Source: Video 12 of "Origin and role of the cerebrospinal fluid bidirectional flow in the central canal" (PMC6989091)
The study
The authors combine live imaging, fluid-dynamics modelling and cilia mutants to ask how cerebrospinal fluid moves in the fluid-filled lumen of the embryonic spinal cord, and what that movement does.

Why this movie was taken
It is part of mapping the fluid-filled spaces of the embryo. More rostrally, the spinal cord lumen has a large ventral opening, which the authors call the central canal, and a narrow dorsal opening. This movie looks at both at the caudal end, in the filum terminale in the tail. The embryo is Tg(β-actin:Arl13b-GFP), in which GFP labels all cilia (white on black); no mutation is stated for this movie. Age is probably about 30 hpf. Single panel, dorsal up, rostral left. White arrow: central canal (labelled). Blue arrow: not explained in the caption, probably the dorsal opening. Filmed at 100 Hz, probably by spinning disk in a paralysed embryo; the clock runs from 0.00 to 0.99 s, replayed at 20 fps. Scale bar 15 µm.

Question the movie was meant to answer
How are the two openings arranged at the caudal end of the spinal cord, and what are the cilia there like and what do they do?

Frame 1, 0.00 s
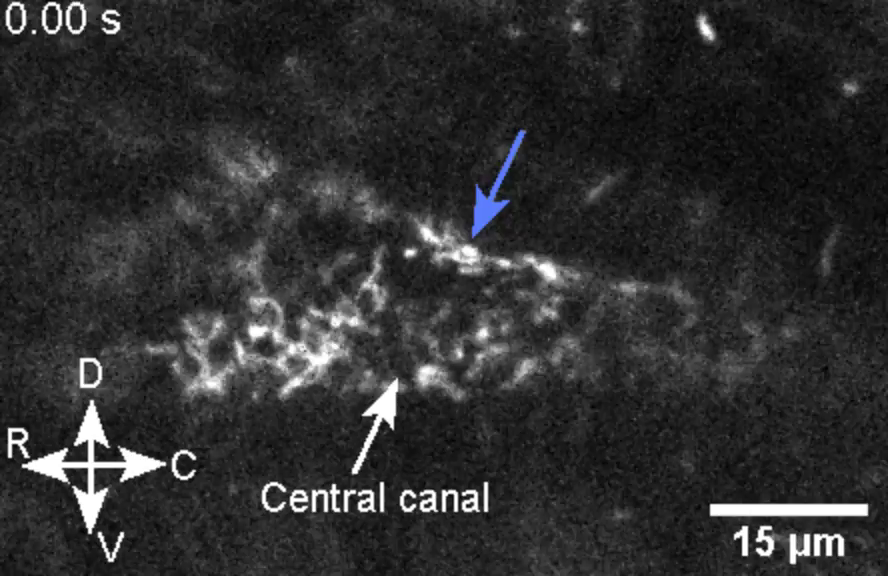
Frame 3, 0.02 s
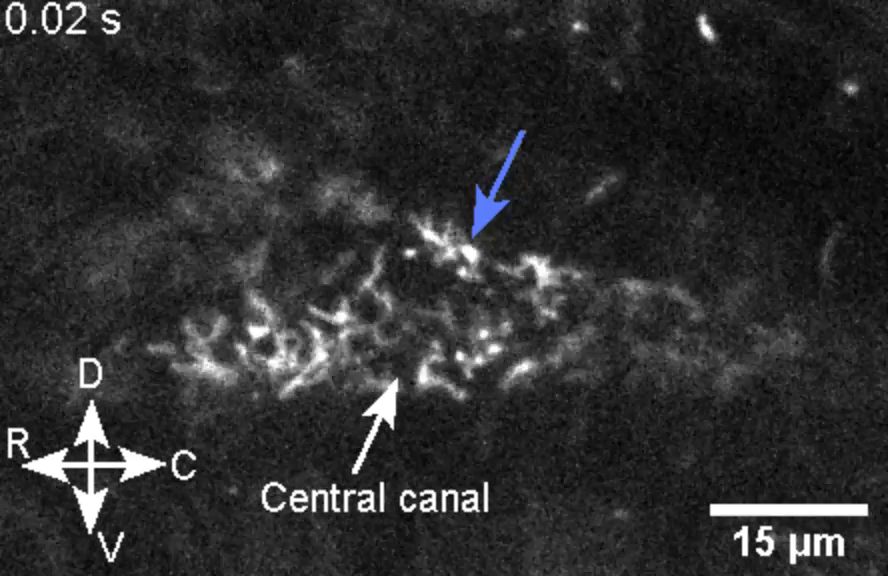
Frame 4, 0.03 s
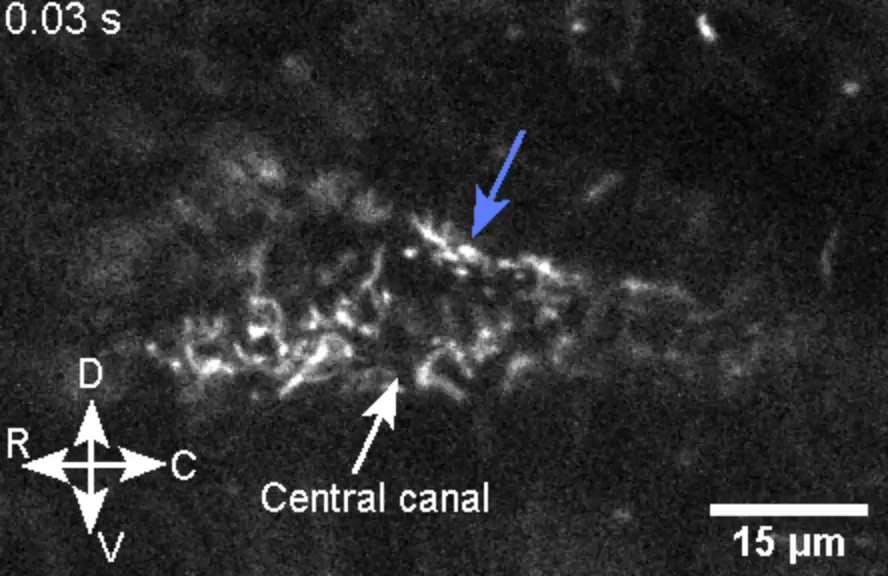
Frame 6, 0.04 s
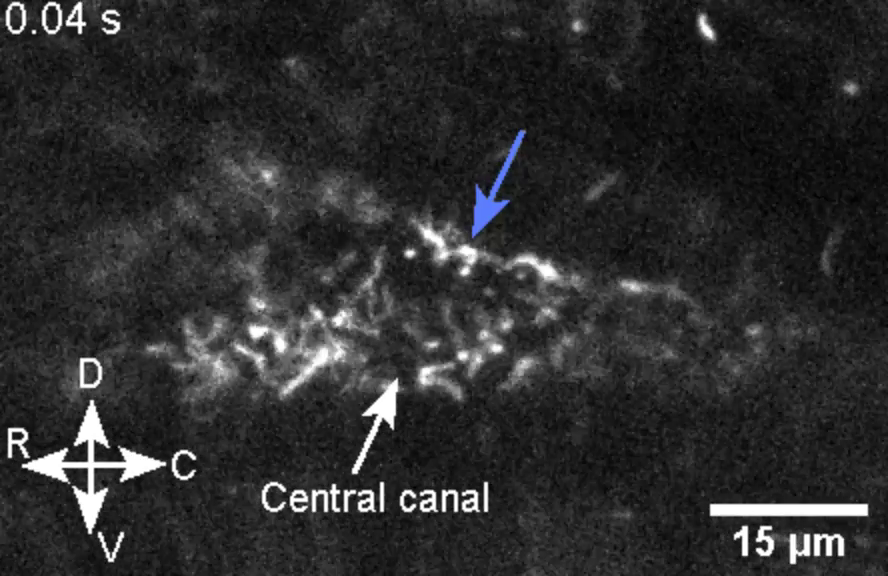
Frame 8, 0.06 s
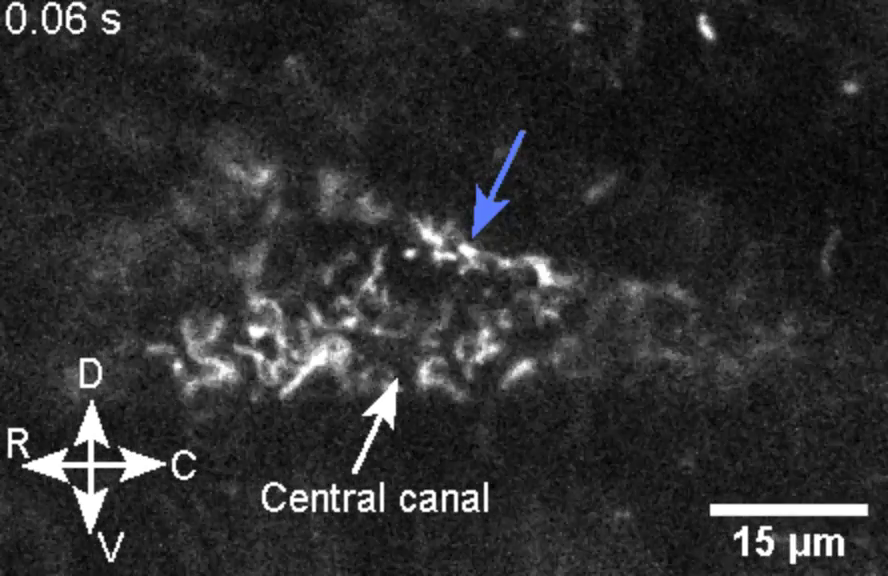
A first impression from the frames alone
Cilia of the dorsal row beat steadily at the caudal end, in a place where more rostral dorsal cilia are reported as still. Seen: just caudal to the arrow, the Arl13b-GFP row cycles between straight line, arch and tuft about every 30 ms from the first frames to the end, while isolated cilia outside the cord and the short prongs at the arrow hold position. Known from the study's more rostral recording (PMC10617989): ventral canal cilia are described as motile, and cilia dorsal to the canal as still. Inference: the filum terminale differs from the rostral cord because motile cilia line its dorsal as well as its ventral side. This could help fluid turn or mix at the closed end. The background states no such dorsal motility.

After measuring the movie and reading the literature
Roof cilia beat at the spinal cord's tail end
In the one zebrafish embryo filmed, two patches of cilia on the upper edge of the fluid space at the tail end of the spinal cord beat 22 and 32 times a second, which fits the authors' own remark that the two channels merge there into one space dense in beating cilia.

In the tail of a zebrafish embryo the spinal cord's two fluid channels, a wide ventral one and a narrow dorsal one, run into each other. The first reader saw cilia along the upper edge of this fork beating, and found it surprising because dorsal cilia further forward are said to be still.

What cannot be tested comes first. There is one embryo, one second, no motility mutant here, no marker of lumen or roof cells, no film of the dorsal opening further forward and no flow measurement. The claim covers this embryo only.

Within it the motion is real. With 20 duplicate frames removed, two patches just caudal to the arrow beat at 32 and 22 Hz in four of four quarter-second windows. Their centroids swing 1-2 pixels with spectral peaks 26-53 times the median; outside objects move 0.2-0.6 pixel with peaks of 4-6. The shape cycle is visible by eye. A fixed base on the dorsal side is supported in one of the two patches; the other varies most dorsally, so its root is uncertain.

Some wording fails. Thirty milliseconds fits one patch, the other takes 45. Beating is strong over about 7 µm and weaker elsewhere: 61% of bright pixels are rhythmic there, 37% in the whole row. The prongs at the arrow show slow, irregular change.

The contrast with the forward cord is real between these two films but weak as biology. In Video 3 the dorsal wall shows no rhythmic patch in any of three seconds, against 24-30 ventrally, and no row-length window exceeds 2.6%. Yet the paper counted 298 dorsal cilia among 1704 motile ones, so Video 3 is stiller than usual and the premise that dorsal cilia are still is wrong here. It comes from a later paper's summary; an earlier paper reports a gradient.

The authors state the main point from this movie: the openings 'converge into a single opening, dense in motile cilia'. Their Figure 7E2 shows dye, not cilia, and no figure I opened shows cilia of this site. What remains new is small: which edge, and at what rate, in one embryo.

The open idea is that caudal roof cells gain motile cilia early. A foxj1a reporter reaches the roof plate only at 48 hpf, but misses part of the gene's expression, and cell identity here is unknown. Several embryos filmed at three levels with lumen and roof plate markers, and a motility mutant, would decide. I score it low: a sound observation, largely stated by its authors.

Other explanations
1. Ordinary sparse dorsal motile cilia, with no caudal enrichment, as the full account of the contrast: about 0.35; compatible with roof cilia beating. For: 298 of 1704 motile cilia are dorsal, evenly spread; 2 strong patches only. Against: whole row 37% versus at most 2.6% in 24 Video 3 windows, though from 1 embryo and 1 movie.
2. Canal floor or side-wall cilia reaching the roof: about 0.18. For: lateral view with a finite optical section, 22 Hz power also below the row, strand varying dorsally. Against: dorsal fixed base in the 22 Hz patch; row about 13 µm above the floor at the arrow (my measurement) against cilia of about 5.8 µm. Side-wall cilia are less well excluded.
3. Still cilia moved by neighbours or flow: about 0.1. For: weak slow power in the prongs. Against: 22 and 32 Hz side by side, full shape cycles; the isolated cilia outside do not test this, as they are not in the lumen.
4. Drift, vibration, duplicates, compression: below 0.02. Aliasing of frequencies above 50 Hz would change the stated rates, not the fact of motion.
Rivals 1 and the best explanation overlap, so the figures do not sum to 1.

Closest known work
Nearest: PMC6989091 (source, opened). Same: this movie, this place, one opening 'dense in motile cilia', and dorsal motile cilia elsewhere in the canal at about 32 Hz. Left as new: only that two patches on the dorsal edge beat, their 22 and 32 Hz, and the wall-by-wall comparison, in one embryo.
PMC10617989 (opened): source of the first reader's premise; says of the embryo 'only ventral cilia are motile', citing the source paper, which counted dorsal ones; shows dorsal and ventral motile cilia at 3 dpf. Later stage, site not treated in passages returned.
PMC6143598 (opened): at 24 hpf more motion in ventral than dorsal planes, a gradient rather than absence.
PMC5717339 (opened): foxj1a:GFP in floor plate at 24 hpf, roof plate at 48 hpf, with long cilia; no beating filmed, and the reporter misses a middle domain of expression.
PMC9270974 (opened): central canal cilia at 17.1 Hz, no caudal dorsal account in passages read.
PMC3567028 (opened): roof plate stretching; no cilia in passages returned.

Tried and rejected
Duplicate frames as a source of rhythm: removed, rhythm stays. Vibration: three outside objects lack comparable 22/32 Hz peaks. Coupling of roof and lower patches near 22 Hz: coherence 0.03-0.33, no better than row against isolated cilium (0.19-0.40), so not claimed. Beating of the entire row: rejected. Threshold choice: order unchanged over nine settings, sizes vary. Dorsal rooting of both patches: supported in 1 of 2. Video 11 as a repeat: z-stack. Seven searches showed no separate study of ciliary motion in the zebrafish filum terminale.

